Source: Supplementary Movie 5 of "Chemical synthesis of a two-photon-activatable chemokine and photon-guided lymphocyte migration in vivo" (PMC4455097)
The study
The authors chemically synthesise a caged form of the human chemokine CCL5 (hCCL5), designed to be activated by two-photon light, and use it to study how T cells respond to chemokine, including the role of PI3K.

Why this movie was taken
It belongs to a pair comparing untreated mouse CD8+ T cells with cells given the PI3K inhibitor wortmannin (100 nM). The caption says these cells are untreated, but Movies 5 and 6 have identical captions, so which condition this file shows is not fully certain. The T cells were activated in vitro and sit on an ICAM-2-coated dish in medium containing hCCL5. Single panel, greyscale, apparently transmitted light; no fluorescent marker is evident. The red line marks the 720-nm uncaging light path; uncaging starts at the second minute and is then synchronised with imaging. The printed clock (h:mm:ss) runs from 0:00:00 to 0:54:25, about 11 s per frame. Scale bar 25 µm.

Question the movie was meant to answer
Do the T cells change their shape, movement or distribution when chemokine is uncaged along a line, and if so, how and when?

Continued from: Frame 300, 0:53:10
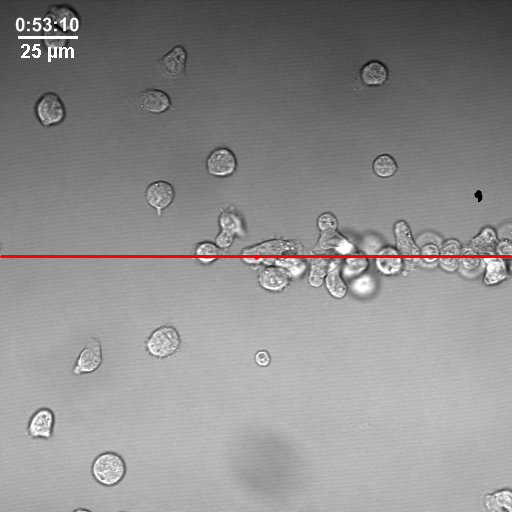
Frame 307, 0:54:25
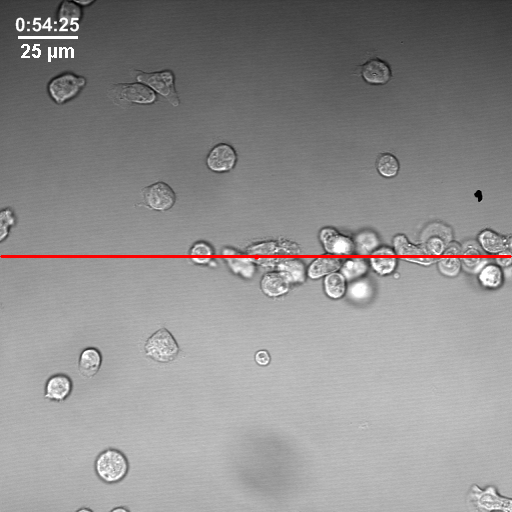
The T cells at the line mostly settle after arriving. The cell that wedged between residents draws in its rear and spreads its front about 8 µm along the line within a minute, and the elongated arrival from above shortens and rounds up. This fits a CCL5 cue that turns cells inward but flattens at the ridge. The knobbly cell moves about 17 µm back across the line, either crawling or dragged. Beside the wedged cell, a resident is a small dense body carrying a large pale blister, and several round bodies lie out of focus, so part of the row is damaged or lifted rather than gripping.

Farther out, guidance stays inconsistent. One low cell advances about 15 µm lineward, narrow rear last, and a cell above spreads and gains about 10 µm. Two others withdraw line-facing processes without advancing, and one above moves away.

The movie ends with a dense, uneven row of cells along much of the line. It supports local recruitment and retention, though damage, contact, drift and random motility may contribute. Polarised crawling does not show that PI3K is working. Compared with the paired movie, where the pile-up is earlier and larger, this sluggish response fits PI3K inhibition better, though it does not prove it.

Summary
Activated CD8+ T cells grip ICAM-2 through LFA-1. In other work chemokine receptors signal through Gi to Rac and actin, with DOCK2 the main route and PI3K a smaller one in naive T cells (PMC8458560). At 0:00:00 most cells are round and scattered, with one cluster of three at the line. After uncaging starts at 2 min, some nearby cells turn toward the line (0:04:05), and two stretch out and crawl along it at about 10 µm/min (0:07:50). Through 0:33:26 recruitment is slow and selective: some cells point a lamella lineward and arrive, while others stay round or leave. From about 0:41:58 arrivals become more frequent, at first mainly from below, then from both sides. Cells reaching the line typically realign along it, reverse or round up, and most stay, although several of the longest residents bleb, swell or stop moving. This fits locally released CCL5 that turns cells inward but loses its directional cue at the ridge. By 0:54:25 an uneven, crowded row has formed.

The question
The movie answers partly. Distribution changes most clearly: three cells sit at the line at 0:00:00, roughly six at 0:16:22, more at 0:33:26 and 0:46:46, and about twenty at 0:54:25. Cells also change shape and movement, extending line-facing lamellae (0:16:22, 0:48:43, 0:53:10) and crawling along the ridge (0:07:50 onward). Early responses appear within minutes; dense accumulation takes over 40. Guidance is weak. After uncaging, tracked cells more than 15 µm below the line move toward it at about 4 µm/min on average, but those above show no net approach. A shared drift in that direction, hinted at before uncaging, probably inflates arrivals from below; removing it leaves a lineward bias of about 2 µm/min. The baseline lasts only two minutes, and no light-only control is shown.

The drug condition can be judged only by comparison. In the paired movie about two thirds of cells are elongated before uncaging, against about a tenth here; they move at 10–11 µm/min rather than 4–6, form a row by about 7.5 min and a heap by about 22 min. Naive T cells given wortmannin also polarise less (PMC8458560). This file is therefore more likely the wortmannin-treated one, with chemotaxis slowed rather than abolished, although a difference between batches could look the same.

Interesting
1. Line crawlers repeatedly reverse, sometimes on contact, rebuilding a round knob behind the new front (0:12:59, 0:27:12). The ridge may sustain motility without setting direction along itself. I am confident of the reversals, moderately of the explanation. Imaging labelled F-actin and myosin while uncaging a graded line would test it.

2. Accumulation becomes faster and more clustered late. Accumulated CCL5 is one explanation; another is that arrivals recruit others. Killer T cells do this with CCL3 and CCL4 through CCR5, but when engaging target cells (PMC7669268), which are absent here, so confidence in a relay is low. One cell waited about 15 µm from the line for some 17 minutes before entering (0:53:10), so reaching the source region is not enough to trigger entry. Stopping uncaging midway, or using chemokine-deficient cells, would separate these.

3. Some residents look damaged. One on the line blebs (0:16:22), becomes a smooth, still sphere (0:38:57) and goes out of focus by 0:52:38; far-side residents turn into dense bodies with pale, circular blisters (0:33:26 onward). Light damage is likely, with moderate confidence, so retention overstates chemokine-driven adhesion. Another, knobbly cell was ragged before it reached the line, so its lobes need another cause, such as a weakened actin cortex. A viability dye, plus the same light without caged chemokine, would test this.

